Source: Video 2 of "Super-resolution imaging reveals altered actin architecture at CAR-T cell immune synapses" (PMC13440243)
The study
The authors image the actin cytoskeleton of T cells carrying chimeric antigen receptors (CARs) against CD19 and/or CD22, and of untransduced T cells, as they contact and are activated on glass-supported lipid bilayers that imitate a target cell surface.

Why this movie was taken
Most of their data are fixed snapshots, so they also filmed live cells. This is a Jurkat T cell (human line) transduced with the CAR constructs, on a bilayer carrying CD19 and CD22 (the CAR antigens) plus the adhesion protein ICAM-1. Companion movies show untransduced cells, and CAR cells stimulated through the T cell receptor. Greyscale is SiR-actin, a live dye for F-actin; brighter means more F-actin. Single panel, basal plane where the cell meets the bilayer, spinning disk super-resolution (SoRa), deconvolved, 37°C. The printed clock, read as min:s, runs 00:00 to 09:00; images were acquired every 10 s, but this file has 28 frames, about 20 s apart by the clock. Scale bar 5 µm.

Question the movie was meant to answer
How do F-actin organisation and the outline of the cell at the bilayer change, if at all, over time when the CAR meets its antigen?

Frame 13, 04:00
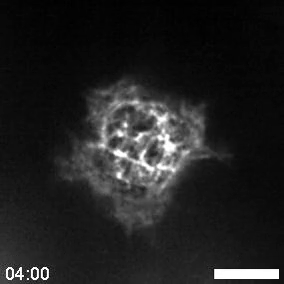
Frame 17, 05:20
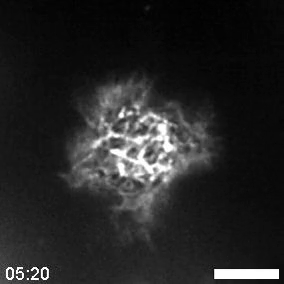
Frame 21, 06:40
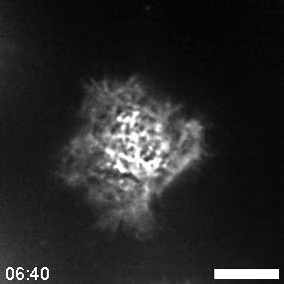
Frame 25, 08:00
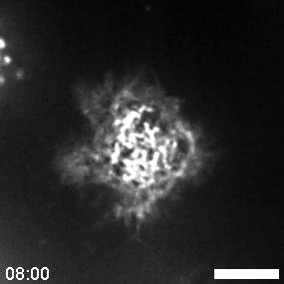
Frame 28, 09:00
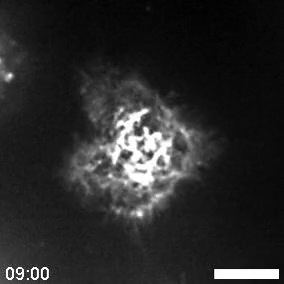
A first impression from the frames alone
The core goes from long strands to fine mesh to thick labyrinth: one fragmentation and coarsening cycle. Seen: two long strands still hold at 06:00, break up almost in place by 06:40-07:20 when the mesh is finest, then link into short thick branching strands by 08:00 that merge further by 09:00. The core occupies about the same place throughout. Inference: a switch in the balance of severing or branching and bundling, perhaps linked to calcium or myosin, could drive a self-organising actin network between textures. The labyrinth resembles coarsening of a crosslinked active gel. The background describes nothing of this kind.

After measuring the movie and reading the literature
One CAR-T cell's actin core is rebuilt
In the one filmed cell, the central actin strands break up over about a minute and are replaced in the same spot by a brighter, more joined-up network, although a small change of focus cannot be fully ruled out.

This rests on one cell, and the decisive tests (a z-stack, undeconvolved data, a second CAR-antigen cell) cannot be run. Focus also shifts slightly during the event: peripheral actin blurs by 07:00 and sharpens by 08:20.

Within those limits, the actin at the centre of this CAR-bearing Jurkat cell is rebuilt where it stands. Strands recognisable for minutes break at 06:40-07:00 and are gone at 07:20; short branched pieces then appear and join. The core keeps its place and brightens while the mean of the surrounding actin stays flat. Successive frames, normally about 0.9 alike in the core, fall to 0.67 at 07:20-07:40 and return to 0.90, and the final pattern keeps almost no memory of 05:20. Allowing pieces to slide 0.6 µm does not rescue the match, so the strands were not merely carried along.

The rest of the description is weaker. The texture does become finest at 07:20, but as the end of a trend that starts near 03:20, not as one cycle. Its rebound is slight and close to the resolution limit, and a third of core pixels are saturated by 09:00. Sharpening or clipping an earlier frame reproduces the wavelength change and part of the loss of strand order. Joining survives the gain test. Focus alone fits poorly, because the periphery blurs while the core becomes finer, and blur would make strands look more ordered, not less. It remains the main rival.

Neither of the two T-cell-receptor controls shows the full sequence (0 of 2). The untransduced cell has a turnover spell during early spreading and a similar wavelength wobble; the other has only motion and coarsening. Fixed primary CAR cells at 8 min show no such thick bright core by eye, 0 of 11, though they are a different cell type. So nothing ties this to CAR signalling, or to CAR cells generally.

The simplest reading is normal turnover of the central network. Late persistence could partly come from the dye, built on an actin stabiliser. Calcium, severing, branching factors, myosin and gel coarsening are all untested; core actin never falls, unlike the published calcium reset.

The paper prints these textures as stills and plots only the outline over time; it reports denser centres in CAR cells. The nearest work describes dynamic central networks in Jurkat cells. What is left as new is an ordered sequence in a single cell, an instance of a known kind.

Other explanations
(a) Small focus or axial change showing a different layer, with deconvolution exaggerating texture: about 0.25.
For: peripheral sharpness and coherency dip and recover at the same time; sharpening lowers both wavelength and coherency.
Against: the periphery becomes blurrier just as the core becomes finer, and blur raises core coherency, it does not lower it (f19 0.433 to 0.465); even strong sharpening gives 0.350, not 0.317; core sharpness is steady except f22; strands break progressively in view.
(b) SiR-actin, a jasplakinolide conjugate, stabilising actin late: about 0.12 as main cause of the persistent end state.
For: lag-1 correlation ends high in the core (0.85-0.92) and periphery (0.70-0.78) of all three movies; jasplakinolide is reported to stop reorganisation of NK synapse actin.
Against: it does not explain strand loss; brightening and refocusing also raise correlation.
(c) Calcium-triggered actin reset: about 0.03, untested. Published as transient cortical loss; core mean here never drops, 178-182 at f20-23.
(d) Myosin-driven active-gel coarsening: about 0.02, untested. Core neither contracts nor moves, rebound is small.
(e) Gain or saturation alone: rejected for joining; accepted as exaggerating thickness and lowering coherency.

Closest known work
Nearest: PMC6898998 (opened, passages), live TIRF-SIM of Jurkat and primary T cells on activating bilayers; ramified central network, Jurkat actin resting mainly on turnover. Same cell line and similar assay. Left as new: only an ordered strand, fine mesh, joined network sequence at a CAR-antigen contact, in one cell.
PMC5835143 (opened, passages): NK and CTL synapses keep a central mesh that is globally stable but rearranges locally, Arp2/3-dependent in NK, frozen by jasplakinolide. Same kind of remodelling; different cells, no such order in passages read.
PMC5316839 (opened, passages): vortex, star, aster transitions, Arp2/3- not myosin-driven, HeLa, over hours.
PMC5140269 (opened, passages): calcium-mediated actin reset; transient cortical loss, not seen here.
PMC13371924 (opened, passages): fixed Jurkat ramified networks contract and densify late.
PMC12936205 (opened, passages): actin waves in primary T cells, absent in Jurkat.
PMC4448150 abstract only. PMC5479650 not in the open collection.

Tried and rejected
Branch length, plain counts and whole-box autocorrelation were noisy. Automatic core masks wandered in v3, so fixed windows were used. My first reading that v3 shares the turnover dip was dropped: local matching shows it was motion. My first claim that focus cannot mimic the coherency change was dropped: sharpening and clipping mimic part of it. A claim that v1 lacks a coherency fall was narrowed: it falls to 0.35 at f27. One script failed on a library argument and was rerun. The jump between frames 8 and 9 is outside the window and was not pursued.

